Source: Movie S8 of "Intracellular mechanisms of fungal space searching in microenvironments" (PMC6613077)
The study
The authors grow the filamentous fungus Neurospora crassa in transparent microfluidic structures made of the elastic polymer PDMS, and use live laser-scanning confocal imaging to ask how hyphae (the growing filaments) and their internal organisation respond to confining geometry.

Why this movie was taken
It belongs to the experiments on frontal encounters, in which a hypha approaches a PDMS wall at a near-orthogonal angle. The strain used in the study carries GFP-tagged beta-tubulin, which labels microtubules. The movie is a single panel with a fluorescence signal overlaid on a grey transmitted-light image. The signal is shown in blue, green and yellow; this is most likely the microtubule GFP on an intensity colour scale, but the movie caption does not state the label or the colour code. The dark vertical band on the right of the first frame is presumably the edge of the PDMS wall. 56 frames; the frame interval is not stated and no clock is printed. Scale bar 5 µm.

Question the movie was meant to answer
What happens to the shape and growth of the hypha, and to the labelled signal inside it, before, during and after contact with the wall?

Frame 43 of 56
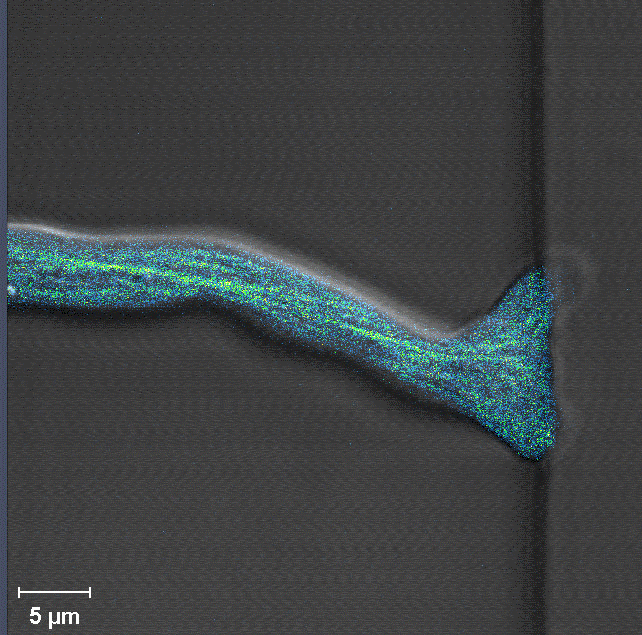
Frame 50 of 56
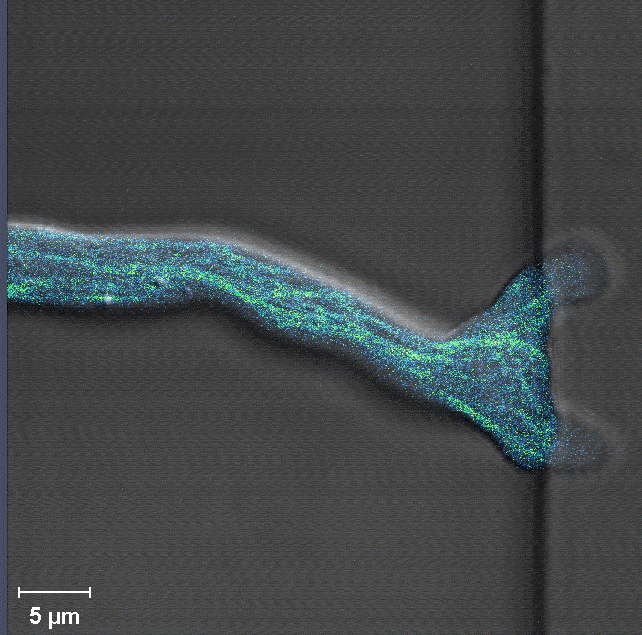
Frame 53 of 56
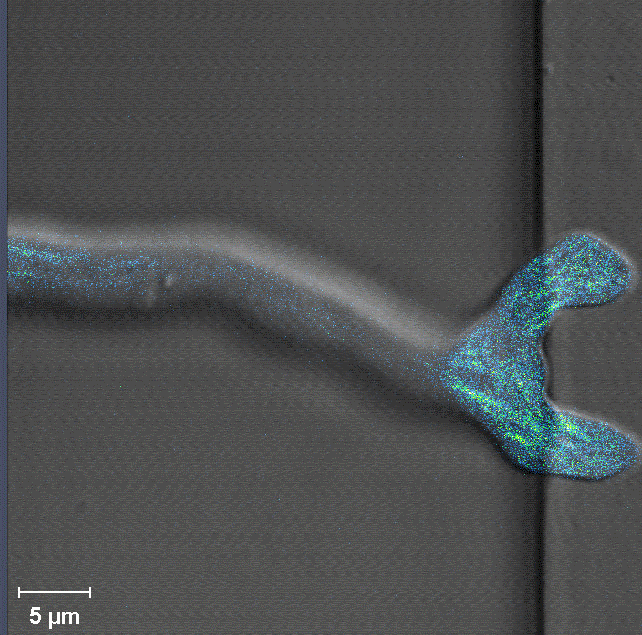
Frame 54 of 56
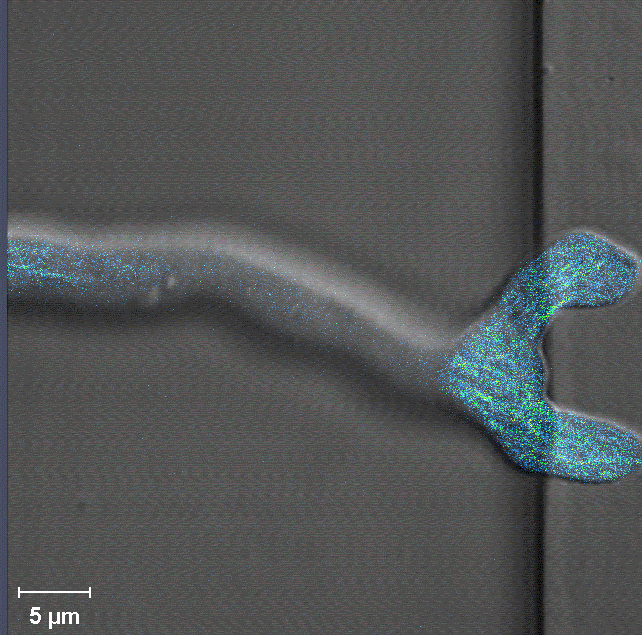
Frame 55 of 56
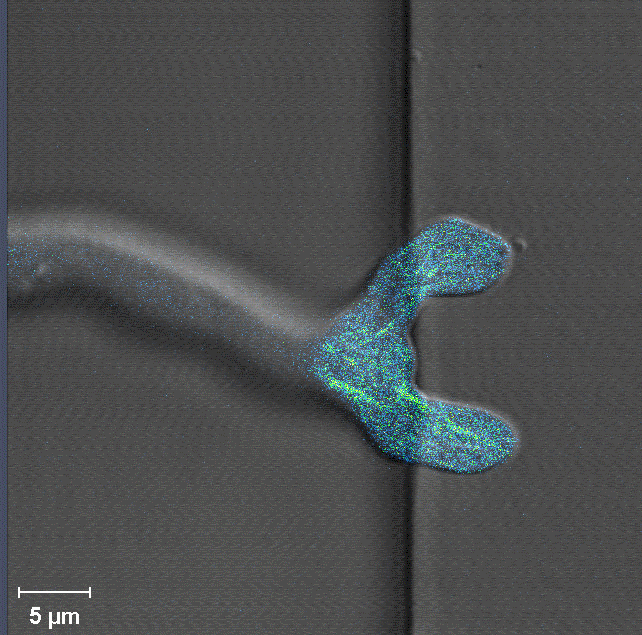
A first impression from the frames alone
Both branches run at one shared depth, and the wall edge seems to cross them undisturbed. Seen: both lobes are equally dim and blurred through frame 52 and sharpen together at frame 53, when the old shaft blurs. The PDMS edge stays straight beside them, and its dark band seems to continue across the branch bases in frames 53-56. Inference: two apices about 10 µm apart, boring independently into elastomer, need not leave the shaft's plane by the same amount. A common offset fits a shared planar route, such as a seam between PDMS and its support, better than two separate penetrations. This differs from the authors' reading of penetration. The early central dent shows that the hypha pressed on the wall, not that it later pierced it.

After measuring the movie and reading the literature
Split fungal tips may slip beneath the wall
In one filmed event, a fungal filament forked against a silicone wall and both new tips crossed the wall line at roughly the same out-of-focus level, which may mean they squeezed under the wall, as other fungi do, rather than drilling through it, but this movie cannot tell which.

The test that would settle this, a z-stack with labelled elastomer, is not available, and there is one event. When the hypha meets the wall it flattens, fans out and forks, and both daughters end up beyond the wall line. Did they drill into the elastomer or slide along its bonded underside?

The shared focal level is seen, coarsely, in 2 of 2 lobes. At frame 53 the microscope was refocused: shaft fluorescence fell from 68 to 15 while the lobes brightened, 41 to 82 and 44 to 73. Outline sharpness is similar in the two lobes before and after, 4.0/3.8 then 7.6/8.2. Against this, the lower lobe lags by about four frames, and some later matched comparisons show it about twofold dimmer. A micrometre or two of difference could be hidden (inference).

The wall edge was not undisturbed. Beside the hypha it was pushed in by under 0.2 µm and then largely recovered, the upper side first; a small whole-wall shift at frame 49 blurs the timing. In the shaft's plane the edge crosses the lobe bases at full strength; in the lobes' plane it is weakened to roughly half. Wall therefore remains at the shaft's level.

The first reader's main argument fails. The tips were not independent: from frame 28 a blurred rim beyond the wall spans the single flattened apex, before lobes exist, and the head is bright in both focal settings. An inherited depth fits either route, and an edge also survives above and below a small hole.

The seam remains a slight favourite on indirect grounds. The chip is 10:1 Sylgard on glass, expected to be far stiffer than the roughly 200 kPa limit reported for Candida. A fixed speck and the sharpest wall edge appear at the lobes' level. Other fungi break such bonds and grow on beneath PDMS. Against it: rounded lobes, no recognised peeling outline, a weakened edge at lobe level, unknown focus direction, and a bond described as irreversible.

Movie S9, the only other crossing among four movies opened, shows the edge visible across one tip and mobile specks on both sides of the line; it does not settle the route. S15 does not show the event its caption names.

The source calls this penetration; I found no depth data in what I read, but Figs S21-S23 were read only as legends. Seam growth is known in other fungi (PMC8163874), so this is chiefly a caution about one caption.

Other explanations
1. True boring into PDMS at a level off the shaft plane (about 35%). For: authors' wording, weakened edge at lobe level, rounded lobes, irreversible bond. Against: expected stiffness, tiny recovering dent. An intact edge does not exclude it, since wall remains above and below a hole smaller than the 10 µm height.
2. Common depth inherited from one apex (about 85%; compatible with either route). The rim spans the contact from frame 28, and the head is bright in both focal settings while the shaft is not. The two apices are not independent, so shared depth cannot choose between seam and boring. This removes the first reader's main inference.
3. Pre-existing gap or moulding recess (about 15%): would also give a common level; no bond-quality record seen.
4. Refocus artefact: the joint sharpening at frame 53 is an operator refocus, so its timing is not biology; the similar sharpness is real within the limits given.

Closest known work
Nearest: PMC8163874 (opened, passages). L. gentianeus and others push between glass and bonded PDMS 'or through the PDMS', continuing in the original direction. Same: straight growth past a wall by breaking the bond. Differs: basidiomycetes, no forked apex, no focal evidence quoted.
PMC11684722 (opened, passages): Morchella and Fusarium disrupt the PDMS-glass bond. Same mechanism, no split tip.
PMC7488538 (opened, passages; threshold from abstract): Candida truly grows inside PDMS, confirmed by surface labelling. Opposing precedent.
PMC6613077 (source, opened): calls this event penetration.
Left as new, if the seam is right: one N. crassa case with both daughters of a fork. No such report appeared in six searches of open titles and abstracts, which is a narrow search.

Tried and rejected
- Wall relaxing in two separate steps, one per lobe: narrowed. The upper side starts to recover first, but the drop at 48-49 coincides with a small whole-wall shift.
- S15 as the microtubule view of S9, as captioned: the file shows a hypha leaving through a gap.
- S9 as proof of a seam: mobile specks lie on both sides of the line, but the wall may be a thin partition. Unresolved.
- Fluorescence-based lobe length and width: unreliable before frame 53.
- Wall tracking in rows occupied by the hypha: follows the cell edge; free rows used instead.
- First speck localisation hit the lobe rim; repeated on the isolated speck.
- Single-direction sharpness (a check C) gave an upper/lower difference (4.4 vs 12.9 at frame 53), attributed to the oblique upper outline; outline normals gave 7.6 vs 8.2.

